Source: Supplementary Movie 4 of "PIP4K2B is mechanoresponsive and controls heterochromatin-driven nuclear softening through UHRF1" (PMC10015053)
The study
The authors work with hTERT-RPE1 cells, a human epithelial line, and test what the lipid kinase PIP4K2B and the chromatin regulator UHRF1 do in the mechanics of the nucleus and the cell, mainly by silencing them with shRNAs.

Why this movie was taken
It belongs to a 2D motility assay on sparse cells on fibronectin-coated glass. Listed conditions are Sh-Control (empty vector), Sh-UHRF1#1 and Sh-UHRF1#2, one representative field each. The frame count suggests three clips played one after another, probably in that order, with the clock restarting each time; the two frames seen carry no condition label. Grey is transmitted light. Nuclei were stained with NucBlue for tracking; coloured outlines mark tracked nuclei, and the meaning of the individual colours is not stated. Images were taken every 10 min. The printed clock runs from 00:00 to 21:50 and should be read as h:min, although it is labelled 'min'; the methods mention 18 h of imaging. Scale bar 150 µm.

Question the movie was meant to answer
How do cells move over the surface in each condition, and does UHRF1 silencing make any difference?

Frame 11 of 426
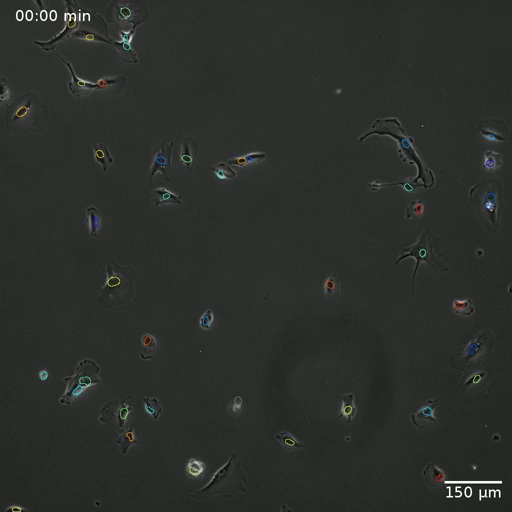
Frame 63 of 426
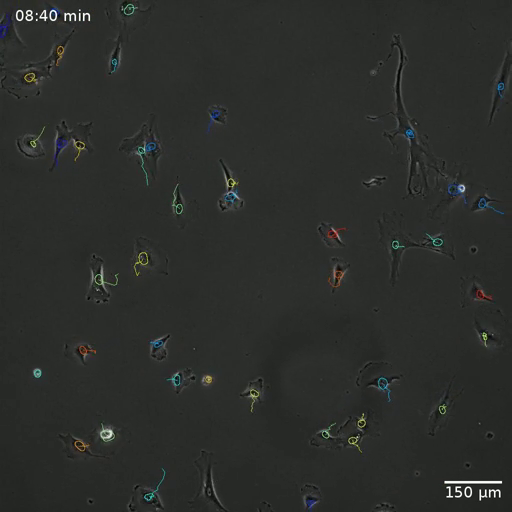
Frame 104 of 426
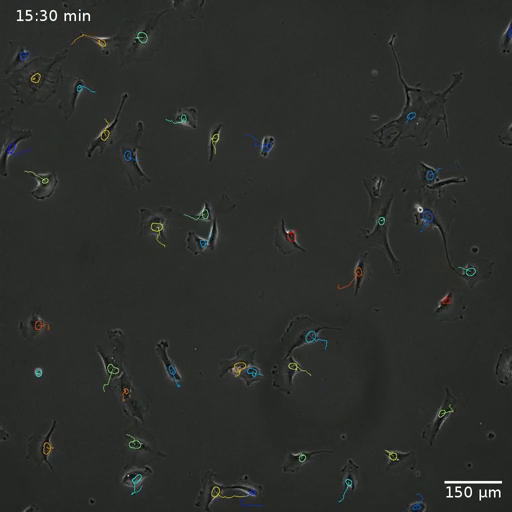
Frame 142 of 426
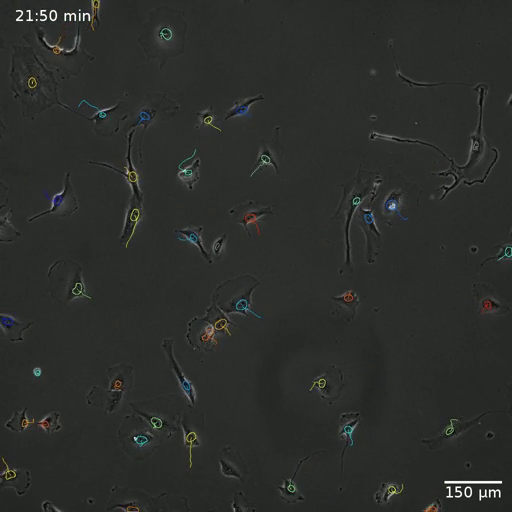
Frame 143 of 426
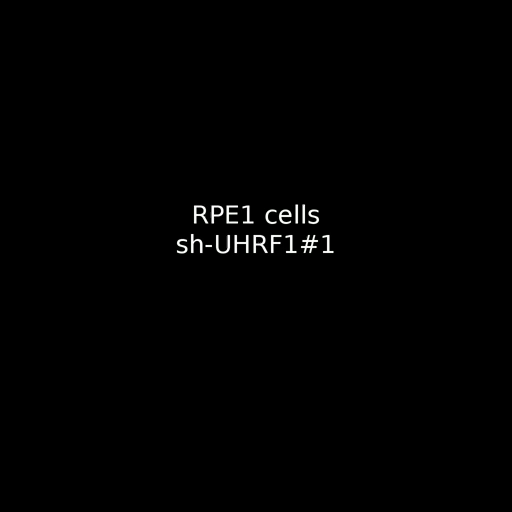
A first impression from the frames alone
Both UHRF1 hairpins leave cells attached and active but migrating about 3.5-fold less. Seen: median nuclear displacement is about 22, 7 and 7 µm in an hour, and 72, 17 and 15 µm in four hours. Hourly moves above 30 µm fall from about 24% to 4% and 2%. Well-separated silenced cells are as slow as grouped ones, and the gap is present from the first hours. Other work: in hepatocellular carcinoma cells, UHRF1 loss increased migration, so the direction depends on cell type. Inference: the open flat surface does not require nuclear squeezing, so the limit probably lies in adhesion, contractility or polarity. Each condition has only one field here.

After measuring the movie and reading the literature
UHRF1-silenced cells stay put, as the paper shows
In this movie, cells depleted of UHRF1 travel about a third as far per hour as control cells, which is the result the paper itself plots.

What could not be tested comes first: the movie has one field per condition, no viability stain and no rescue, so cause and mechanism are not established by it.

The slowdown itself is clear. Re-detecting the drawn nuclear outlines and linking them independently, 71 of 74 tracks with the first UHRF1 hairpin and 68 of 68 with the second move less per hour than the control median. The medians are 21.0 µm in control, 7.1 and 6.0 µm in silenced cells, a 3.0- and 3.5-fold difference. Changing detection and linking settings does not alter this, nor does drift correction. A measure without tracking agrees: after one hour silenced fields still resemble themselves more than the control field does. Tracks are segments, not unique cells.

The gap is present in every four-hour bin, and isolated silenced nuclei are as slow as crowded ones, so neither decline during imaging nor crowding explains it. Successive hourly moves are also less aligned, so persistence falls with speed.

The phrase 'attached and active' needs narrowing. Only 40 of 74 and 32 of 68 silenced tracks ever sustain a move above 15 µm in an hour, against 58 of 61 in control, and 9 and 14 barely move. In one close-up some cells spread, retract and turn, while a round object stays still. Poor health of a subset may contribute, although nearly the whole distribution is shifted.

All this is what the movie was made to show. Figure 5G plots speed and path persistence for both hairpins, each roughly halved, and 5H the trajectories; the text cites this movie, with three experiments. The supplement shows that both hairpins lower UHRF1 and nuclear YAP.

The proposed mechanism is plausible but untested. The paper states that UHRF1 knock-down impairs focal adhesion number and slows spreading; its traction, myosin and FAK data are for PIP4K2B silencing. The UHRF1 re-expression shown rescues spreading, not migration. Cell-type dependence is fair: loss of UHRF1 slows gastric cancer cells (PMC6435548) and speeds up hepatocellular carcinoma cells (PMC5459852).

Among sister movies, four PIP4K2B hairpins and three of four inhibitor clips are slow. The THZ 10 µM clip is not, although the blot shows UHRF1 gone at that dose. Figure 6E plots that dose as slower, so an atypical field or exchanged clips is likelier than a real dissociation.

The observation is real within these fields and already published by the authors.

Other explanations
1. Poor health or arrest of part of the cells, contributing (about 15% as main cause). For: more near-still tracks (9/74, 14/68 vs 2/61), smaller nuclear outlines (601, 525 vs 751 µm², coarse), round still objects. Against: the whole distribution shifts, with 68/74 and 66/68 below the control lower quartile. No viability stain in this movie.
2. Off-target hairpin or transduction effect (about 10%, overlapping with 1). Against: two hairpins agree and both lower UHRF1. Not excluded without rescue.
3. Crowding (<5%): isolated nuclei are equally slow.
4. Tracking, drift or display artefact (<2%): settings, drift correction and frame decorrelation agree.
5. Unrepresentative field (<5% for direction): Fig 5G agrees; the exact ratio could differ.

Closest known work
Nearest: PMC10015053 (opened; the source paper): same cells, hairpins, assay and movie, reporting lower speed and persistence. What is left as new: nothing of substance, only the displacement figures by interval and the check on isolated cells.
PMC6435548 (opened, passages): UHRF1 shRNA reduces transwell and scratch migration in gastric cancer cells; same direction, but bulk assays and apoptosis rose.
PMC5459852 (opened, passages): UHRF1 loss increases migration and invasion of hepatocellular carcinoma cells; opposite direction, transwell.
PMC5354676 (not opened; search listing only): title says UHRF1 promotes proliferation and metastasis in hepatocellular carcinoma, so the opposite sign is contested there.

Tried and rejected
Background phase-correlation drift failed once and was then noisy because moving cells contribute; replaced by the median motion of tracked nuclei. A split into rounded and flat cells by brightness left only 4-9 flat tracks per clip, in which the gap was smaller (14.6 vs 6.4 and 9.1 µm); too few to use. Area-matched comparison had only 2-5 tracks per clip (3.0, 3.5, 2.6 µm: no difference among these smallest objects), uninformative. My earlier 'ever >15 µm in an hour' figure (66-70%) was inflated by single-frame jumps; the stricter count is 40/74 and 32/68. Cell area per nucleus from texture showed no clear loss (8452, 6581, 7623 µm²). A search for UHRF1 in retinal pigment epithelial migration found nothing on point.

